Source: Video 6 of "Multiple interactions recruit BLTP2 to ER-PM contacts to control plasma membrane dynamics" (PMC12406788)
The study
The authors examine where BLTP2, a large bridge-like lipid transfer protein anchored in the endoplasmic reticulum (ER) by an N-terminal transmembrane helix, is located in cultured human and other mammalian cells, what it binds, and what it does. Earlier reports disagreed about which membranes the ER contacts at BLTP2 sites.

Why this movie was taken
It is part of the live imaging of BLTP2 and macropinosomes (large vacuoles formed by bulk uptake at the cell surface). A COS-7 cell expresses BLTP2 with an internal EGFP tag (BLTP2^EGFP). Fluorescent antibodies against the outer part of MHC-I (anti-MHC-I-647), added to the medium of live cells, label the plasma membrane and macropinosomes. No drug or other stimulus is stated for this movie. Three panels, left to right: merge (MHC-I magenta, BLTP2 green), anti-MHC-I-647 alone in grey, BLTP2^EGFP alone in grey. Confocal imaging, one frame about every 7 s; the printed clock runs from 0.0 to 19.8 min. Scale bar 2 µm.

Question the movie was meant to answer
What happens to MHC-I-labelled macropinosomes over time, and how is BLTP2 distributed relative to them?

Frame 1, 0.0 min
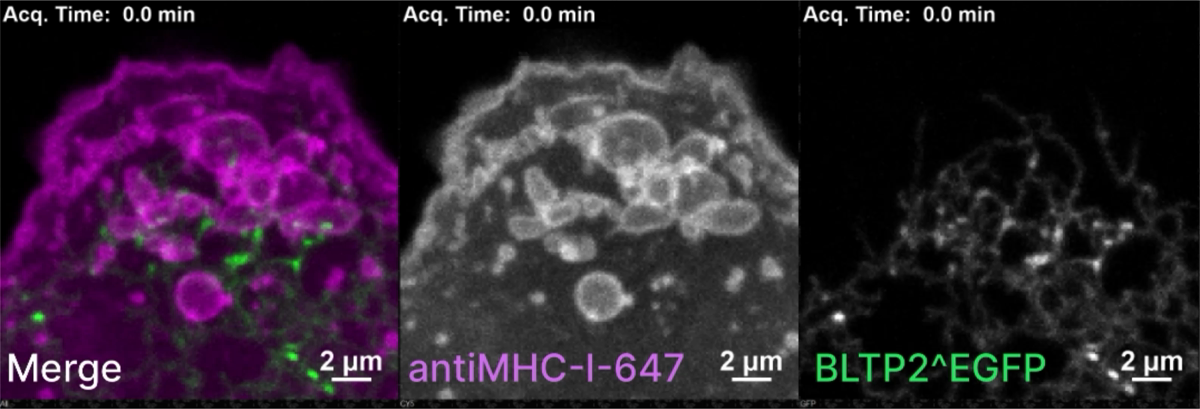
This COS-7 cell is taking up fluid in bulk at a ruffled margin. Actin-driven ruffles, not labelled here, typically fold over and seal plasma membrane into macropinosomes, which then move inward, shrink, fuse or recycle membrane as their surface identity matures. Antibody bound to the outer part of MHC-I rides in with that membrane, so it outlines both the cell edge and the vacuoles derived from it. BLTP2 is anchored in the ER and is thought to bridge to a partner membrane, carrying lipids along a hydrophobic groove. Its accumulation along part of the ER would therefore suggest a contact site, and the movie can test whether macropinosomes acquire such contacts, and at what age.

Uptake is already well under way. MHC-I-lined vacuoles, round, elongated and crowded together, lie behind the folded margin, and one round vacuole about 2.5 µm wide sits deeper. BLTP2 faintly traces the ER network, with thin tubules reaching toward the edge, and concentrates in short bright patches. Most patches lie among or inward of the crowded vacuoles; no MHC-I-rich rim is continuously coated. Some flank dark gaps in the ER with little MHC-I, possibly older vacuoles that have lost the marker, but one frame cannot establish their origin.

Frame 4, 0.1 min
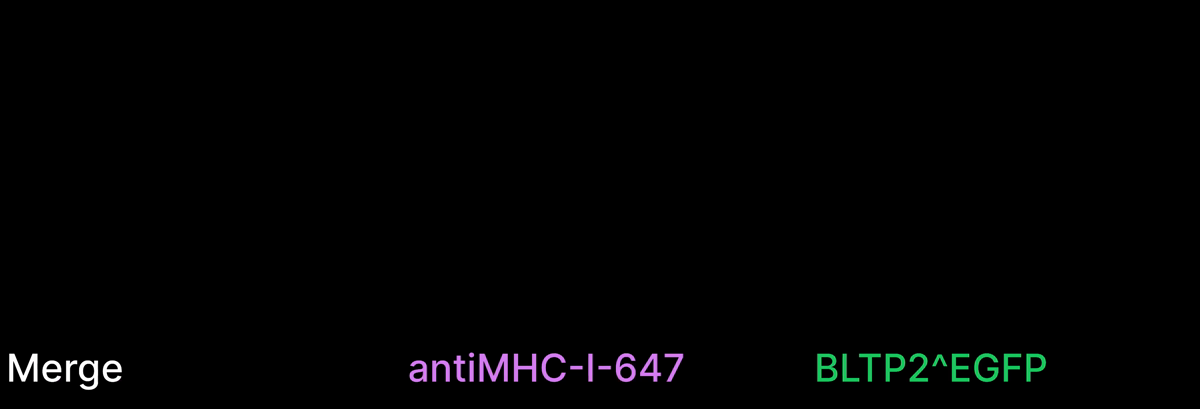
The cell's behaviour cannot be read over this interval, because the frame carries no image data: MHC-I and BLTP2 signals vanish together, along with the printed clock and scale bars, leaving only the panel names. This is a gap in the video, not a loss of macropinosomes, bleaching or release of BLTP2 from the ER. No process in the cell would remove the plasma membrane, the crowded vacuoles and the ER network all at once within seconds.

The state at 0.0 min therefore remains the only evidence: MHC-I-lined vacuoles behind the ruffled margin, and BLTP2 in patches along the ER, mostly among or inward of them. Whether those vacuoles shrink, fuse or lose MHC-I, and whether BLTP2 gathers on them as they age, is still open.

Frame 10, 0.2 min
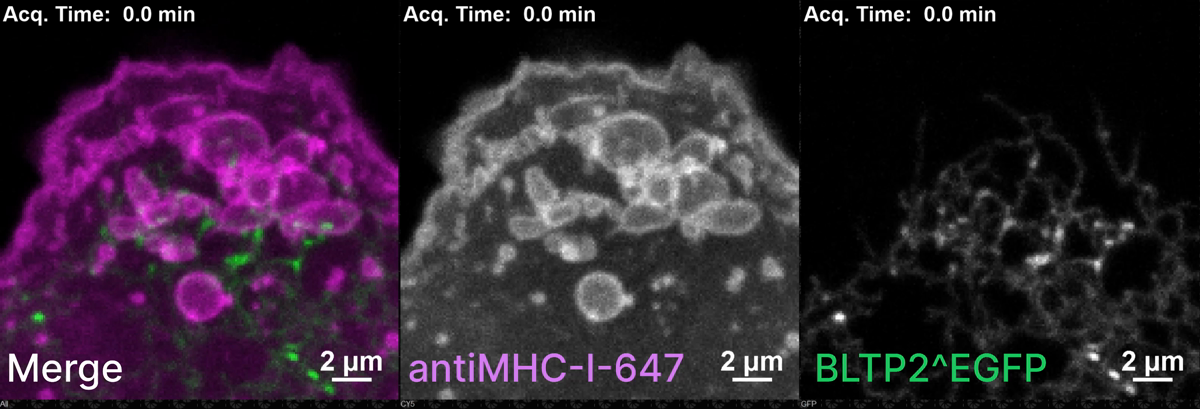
The cell is still at its starting point: the printed clock again reads 0.0 min and the whole scene is back, which confirms that the blank was a gap in the video. No maturation, fusion or shrinkage can be inferred yet.

The starting state does suggest that BLTP2 does not simply follow MHC-I. The largest MHC-I-lined vacuole near the margin has almost no BLTP2 along its outer rim, although thin ER strands reach that region. The strongest BLTP2 patches sit just inward of the crowded vacuoles, several beside dark, rounded spaces with little MHC-I; only a few small spots overlap MHC-I-lined membrane. If those spaces are older macropinosomes, ER contacts may form after surface cargo leaves, but they could equally be other organelles. The deep round vacuole carries a small MHC-I-bright knob, possibly a docked vesicle or a budding recycling carrier; later frames must distinguish these.

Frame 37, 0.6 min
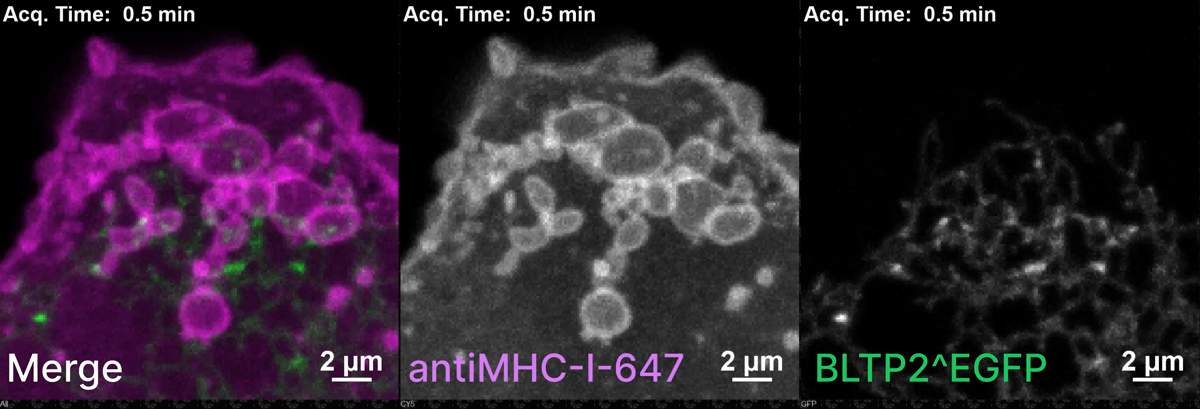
Over the first half minute, macropinosomes are being rearranged faster than they mature. The margin keeps ruffling: a rounded, MHC-I-labelled sheet swells outward within about 7 s, then thins and folds into a narrower edge, as expected of rapid actin remodelling. Just behind it, an elongated vacuole becomes more sharply outlined, either by opening up or by moving into focus; no sealing event is visible.

Deeper in, the row linking the crowded vacuoles breaks apart, and small MHC-I-rich vesicles become a chain reaching the deep round vacuole. Motors probably pull them along microtubules. Contact is not yet fusion: that vacuole keeps its size and strong rim. Its knob gives way to small bumps on the underside, leaving docking and budding unresolved.

BLTP2 patches shift with the ER but remain mostly between or inward of the vacuoles, and none of the MHC-I-rich rims acquires a BLTP2 coat. A spot over the largest vacuole may be an ER strand crossing above or below it.

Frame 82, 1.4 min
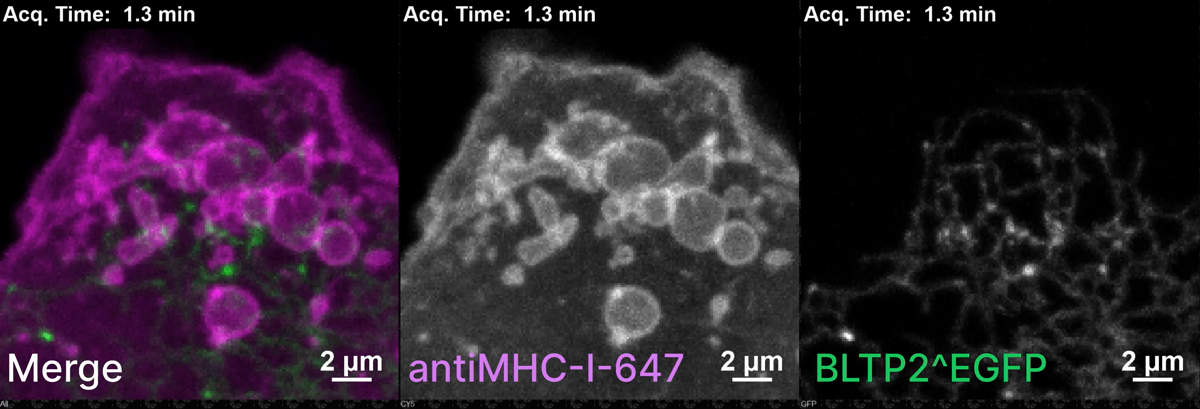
The cell now appears to feed small vesicles into its deep macropinosome. The MHC-I-rich chain reaching it draws into a cap on the vacuole over about half a minute; then, within one or two frames, the link disappears, leaving one small vesicle behind, while the vacuole becomes briefly angular and then rounds up slightly larger with bright tips. Fusion followed by relaxation of the added membrane would explain this order, although vesicles leaving the focal plane cannot be excluded. The tips may be unmerged vesicles or budding carriers.

Near the crowded group, an elongated vacuole becomes round, probably as outside forces ease or its membrane tension rises. The margin meanwhile throws out another short-lived ruffle.

ER tubules advance toward the margin, and one arches along the outer rim of an MHC-I-lined vacuole. BLTP2 there is no brighter than on other ER strands, so proximity alone does not enrich it. Its brightest patches remain inward, one beside the leftover vesicle.

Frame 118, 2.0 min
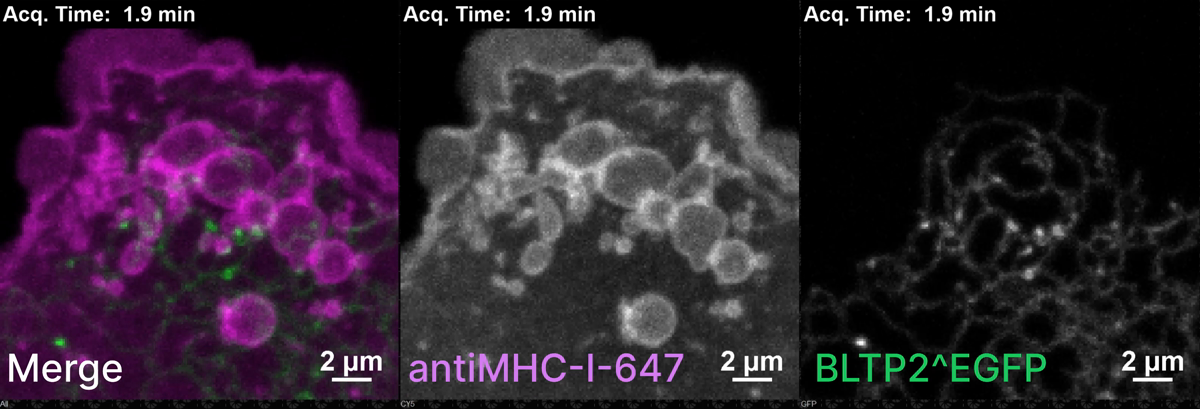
The cell enters a stronger bout of ruffling, pushing out several broad, rounded sheets at the corners and flanks of its margin during the last 20 seconds or so. MHC-I fills them fairly evenly instead of marking only their rims, which favours thin, probably actin-driven sheets over blebs. None has visibly closed into a macropinosome, and no BLTP2-labelled ER enters them.

The deep vacuole stays round and similar in size, with small MHC-I-rich knobs persisting on one side. Full merger of its cap was therefore not established, and docked vesicles or recycling buds remain possible. Inward of the crowded group, two elongated vacuoles briefly look like one bent tube, then appear as a narrower body and a rounder one, consistent with temporary contact or incomplete fusion.

ER strands now curve around the large crowded vacuoles, at least in projection, without forming a bright BLTP2 coat. BLTP2's strongest patches remain just inward, supporting the view that nearby ER alone is not enough to concentrate it.

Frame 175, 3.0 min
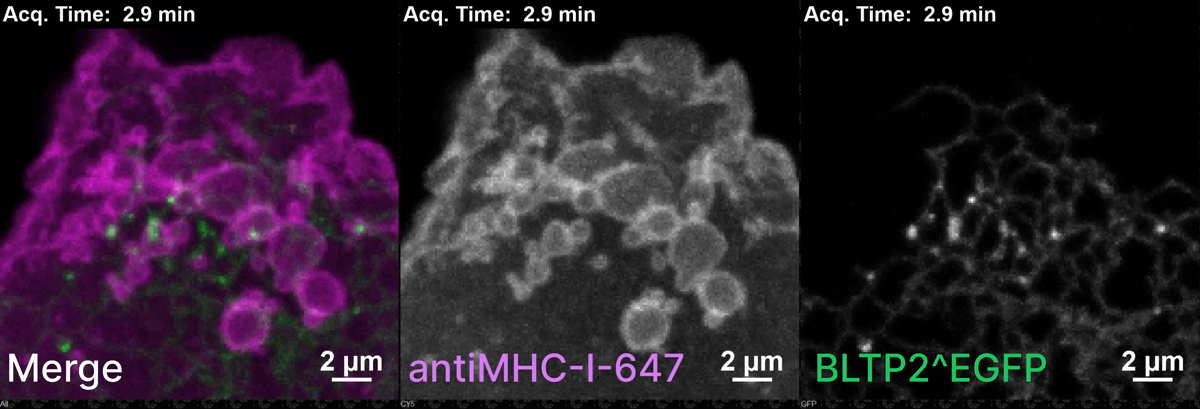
The cell folds its broad sheets back into the margin. Over the minute to 2.9 min on the clock, the sheet at the leading corner spreads, then crumples into MHC-I-rich ridges, while smaller lobes open elsewhere. Near one flank, curved ridges frame a darker pocket, perhaps a forming cup, but no closure is visible.

Inward of the crowded group, the elongated body and its round neighbour give way to a chain of small MHC-I-lined vesicles, by either fragmentation or arrival of new ones. Another round vacuole moves inward, narrowing its gap to the deep one from about 3 to 2 µm, probably by motor transport; the deep vacuole shrinks at most slightly and keeps its knobs.

The ER loops over the large vacuoles rearrange into a polygonal mesh, so they were not stable wraps. BLTP2 gathers into fewer, brighter patches. One partly overlaps small MHC-I-positive membranes and another persists at the inner edge of the large vacuoles. These could be local contacts, but the large rims remain uncoated.

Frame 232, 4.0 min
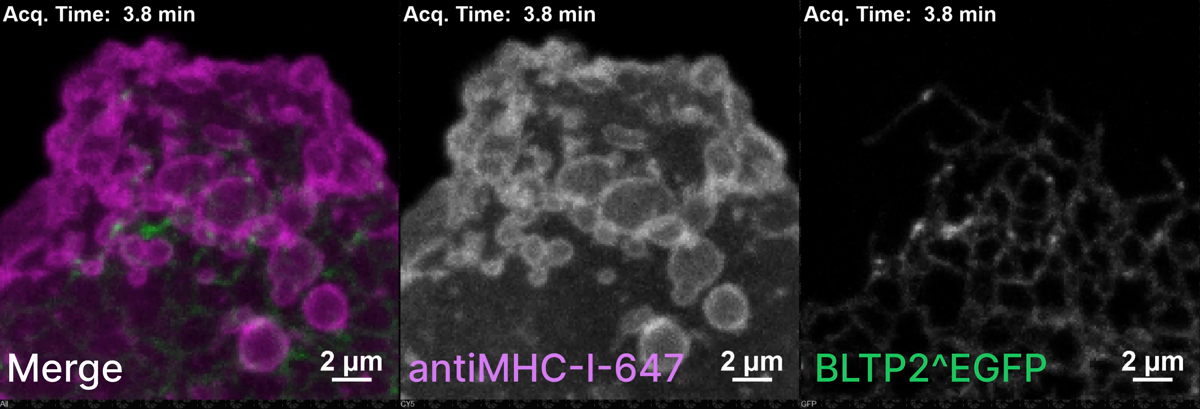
The cell is contracting and folding its margin while ER pushes into the space behind it. One flank bulges outward around 3.3 min on the clock, then breaks by 3.8 min into rounded lobes, and ring-like MHC-I profiles stand out along both flanks. These may be cups or newly sealed macropinosomes, since a single plane cannot show closure.

BLTP2-labelled ER tubules reach these lobes with apparently free tips. One arching strand straightens into a kinked tubule and gains a bright BLTP2 spot close to the folded membrane, possibly a plasma membrane contact.

Inward of the crowd, several scattered BLTP2 patches fade, while the one among the small vesicles compacts and then spreads into a short band. It borders two MHC-I-lined vesicles that press together without clearly merging. BLTP2 therefore seems to redistribute within the ER over tens of seconds, although focus could contribute.

The inward-moving round vacuole separates from its larger neighbour, which becomes drawn out, and loses its knob. It and the deep vacuole keep strong MHC-I rims without BLTP2 coats.

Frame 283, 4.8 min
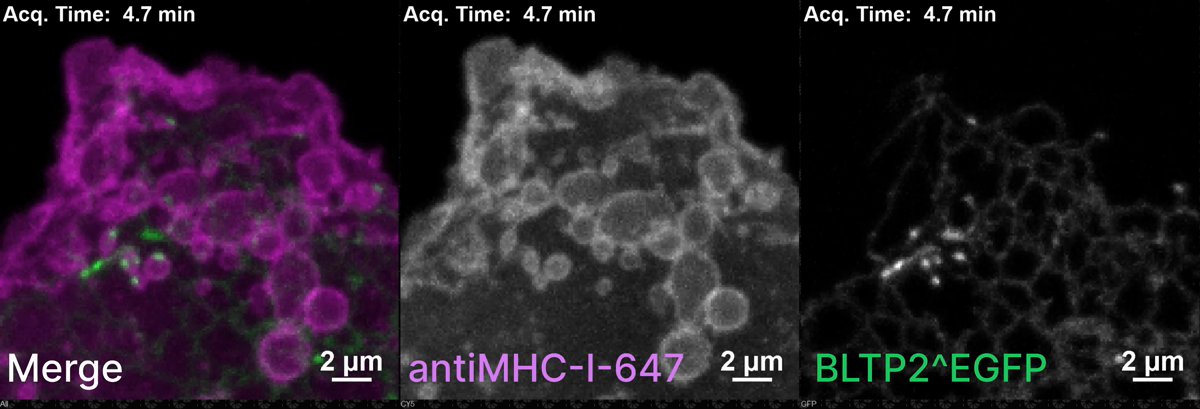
BLTP2 is now concentrating around a particular set of small, MHC-I-lined vesicles inward of the crowd. Over about 50 seconds, its short band becomes a brighter streak along the ER and a cluster of discrete spots, several directly against or over those vesicles. The build-up is progressive and local while the rest of the ER network stays dim, so BLTP2 is probably being captured at new contacts rather than ER simply drifting into focus. This is the best evidence so far for vesicle-selective recruitment, perhaps by a partner or lipid the larger vacuoles lack; vesicle age remains unknown.

The deep vacuole rounds up and its drawn-out neighbour becomes a smooth oval touching both adjacent vacuoles, without visible fusion. Faint ER mesh overlaps the deep vacuole, but no bright coat forms.

At the margin, a fresh sheet emerges at the leading corner and widens within about 20 seconds. ER tubules persist behind it, and one BLTP2 spot sits at the tip of a thin MHC-I-rich strand, possibly a membrane tubule or fold.

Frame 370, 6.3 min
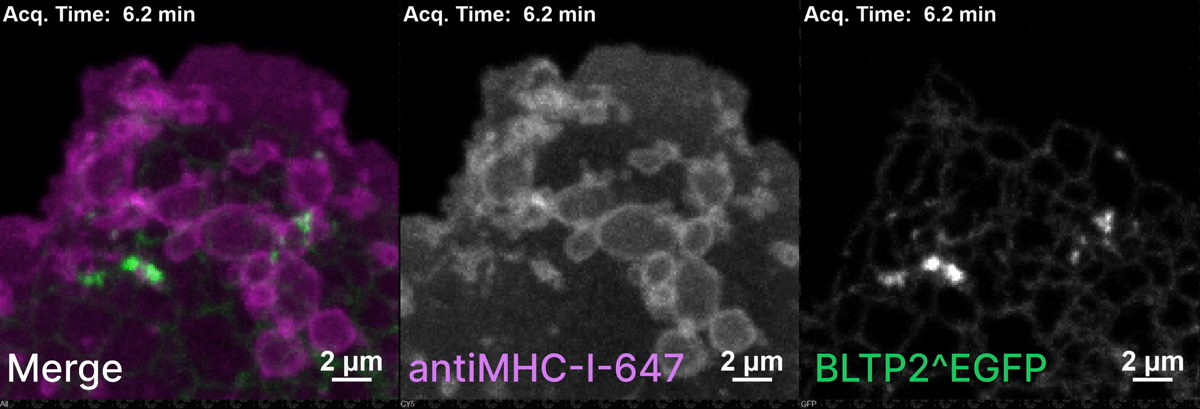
The cell now builds BLTP2 contacts on a macropinosome as it collapses, probably because the vacuole has reopened onto the plasma membrane. Around 5.0 to 5.2 min on the clock, BLTP2 spots merge into a crescent on one side of a small, round MHC-I-lined vesicle. By 5.7 min that vesicle has narrowed to a spindle with pointed ends, and at 6.2 min only a small, irregular MHC-I-rich body remains against a larger, brighter BLTP2 patch. The crescent precedes most of the collapse, so contact comes first. In another movie of this study, the plasma membrane lipid PI(4,5)P2 returns abruptly to a macropinosome as it fuses with the surface, and BLTP2 then builds up over one to two minutes as it narrows. Fusion here would likewise let fluid and membrane escape, but no opening is visible. Ion-driven shrinkage, known in macrophages (PMC9203271), and tilting out of focus remain possible, and the order does not show that BLTP2 drives collapse.

A second BLTP2 cluster appears from about 5.7 min among vacuoles near the opposite flank and strengthens, so recruitment is repeated locally. The deep vacuole and its neighbour become smaller and more angular, perhaps losing tension, without BLTP2 coats.

Meanwhile the margin spreads a broad sheet that BLTP2-labelled ER does not enter.

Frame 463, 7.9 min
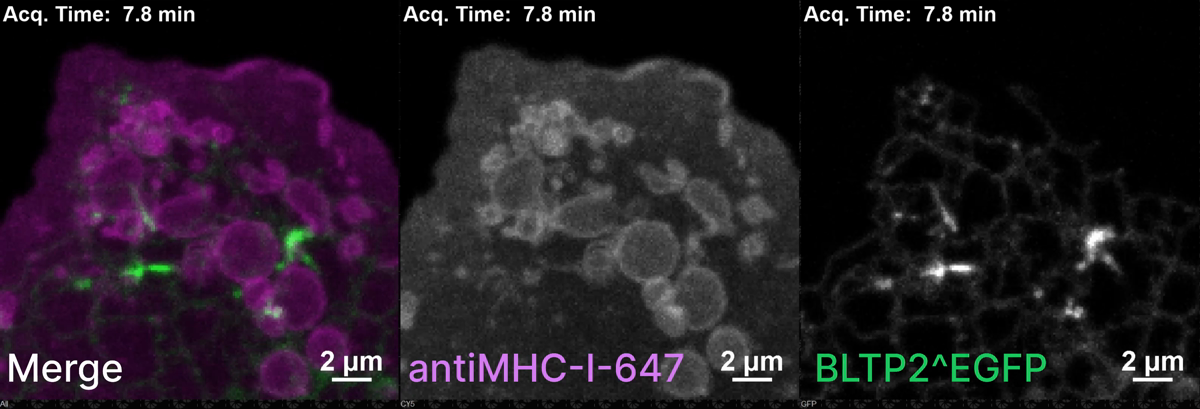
BLTP2 contacts are now settling along tubular structures as nearby macropinosome membrane collapses. From 6.2 to 6.7 min on the clock, the strongest patch rounds up into a compact blob, then sends out a tail beside thin MHC-I-lined strands. By 7.8 min it is a straight, narrow rod with little MHC-I left. A shrunken macropinosome drawn into a tubule would explain this, with ER held along its length. MHC-I may have been recycled or diluted, or the rod may be a BLTP2-rich stretch of ER. A second, fainter rod appears at the inner edge of the crowded vacuoles.

Recruitment also spreads: the flank cluster grows into a branched patch beside a vacuole that has narrowed, and BLTP2 spots gather on small vesicles next to the deep vacuoles. The large neighbouring vacuole rounds up by 7.3 min yet stays uncoated.

The notched margin smooths into a broad sheet, with small ring-like MHC-I profiles left behind at the corner. One ER tubule now reaches the sheet's base.

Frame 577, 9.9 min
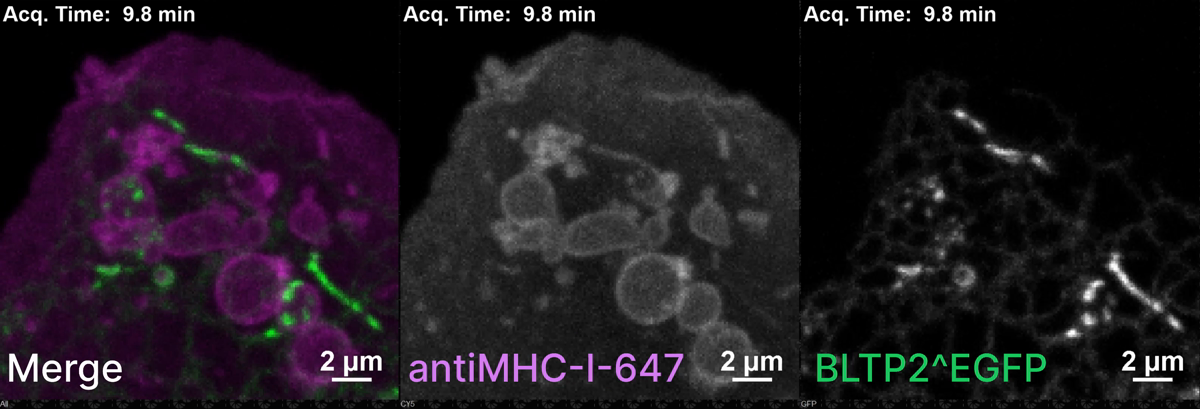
BLTP2 contacts now extend along macropinosomes as they flatten and narrow, which favours the collapsed-macropinosome explanation for the earlier rods. Beside the crowded group, several MHC-I-lined vesicles give way to an elongated body. By 8.6 min on the clock, while the body is still about a micrometre wide, BLTP2 marks one of its ends with a bright spot and a thin arc over the neighbouring vesicles. BLTP2 then lines its sides from about 9.2 to 9.4 min as it tapers, and by 9.8 min both markers share a thin strand. Contact therefore begins locally and spreads during the collapse, as it might if plasma membrane lipids entered from one opening, although none is visible. At the flank, the branched patch similarly straightens and lengthens into a rod several micrometres long.

The inward rod bends and becomes a small BLTP2 ring at 9.0 min that persists with faint MHC-I, probably contacts surrounding a vesicle.

Larger vacuoles are no longer exempt: one deep vacuole shrinks from about 3 to 2 µm as BLTP2 spots gather around it, and spots now overlie a large crowded vacuole. Its larger deep neighbour stays round and uncoated, so recruitment follows each macropinosome's state, not simply its MHC-I or depth.

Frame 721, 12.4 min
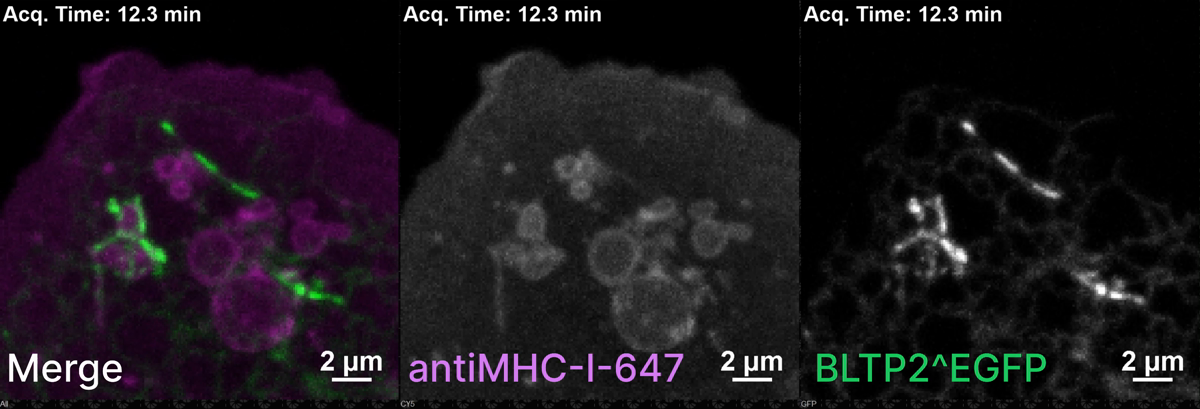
BLTP2 contacts now assemble around two crowded macropinosomes before these collapse, so a vacuole need not be flat or narrow to recruit BLTP2. Scattered spots line up along the rims by 10.5 min on the clock, lengthen into arcs by 11.4 min while the vacuoles are still rounded, and draw together into a branched pattern by 12.3 min as both shrink and become angular. Contacts probably form as foci that spread or merge along the membrane. This order does not show that BLTP2 causes shrinkage; fluid escaping through an opening to the plasma membrane would give the same sequence. The lower vacuole's thin MHC-I-rich tail still lacks BLTP2, so tubular shape does not bring contacts at once.

The coated vacuole between the two large deep ones collapses too. Those two then fuse: their outlines merge between 11.0 and 11.3 min, and vacuoles about 3.4 and 3.1 µm wide give one about 4.5 µm wide, the size expected if their membrane is conserved. The product stays mostly uncoated.

The rods near the margin persist as their MHC-I strand fades, suggesting that contact outlasts this cargo. The flank rod shortens. A cluster of small MHC-I-lined vesicles beside the margin rods stays uncoated, so small size is not the trigger.

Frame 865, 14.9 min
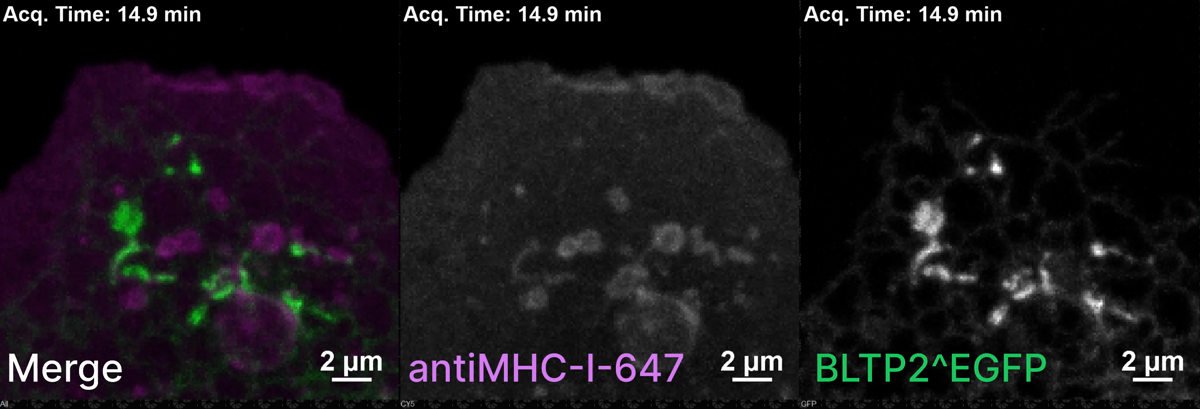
BLTP2 contacts now reach previously bare macropinosomes and again precede their collapse. The round vacuole beside the large deep one gains spots along its rim by 13.1 min on the clock, while still about 2 µm wide. Spots gather through 14.0 min, and by 14.9 min only a small, irregular MHC-I-rich remnant lies among short BLTP2 strands. Near the flank, a smaller round vacuole repeats the sequence: BLTP2 spots appear on it from 13.4 min, it flattens by 14.2 min, and by about 14.7 min a bright BLTP2 knot sits on a thin MHC-I-positive strand. The large deep vacuole keeps its size, with BLTP2 mostly along one flank and nearest the remnant.

The collapsed crowded pair resolves into thin, forked MHC-I-positive strands. BLTP2 lines much of these, including the tail that was bare at 12.3 min, first as beads and then as a rod on a sideways branch. Above them, BLTP2 packs into a ball with little MHC-I, possibly tangled membrane remnants and ER.

The rod near the margin bends from 13.3 min against a small MHC-I-positive profile that disappears by 13.9 min, then shrinks to dots by 14.9 min. Contacts therefore probably dissolve once their partner membrane is consumed, perhaps by flowing into the plasma membrane. Several small MHC-I-lined vesicles remain uncoated, keeping recruitment selective.

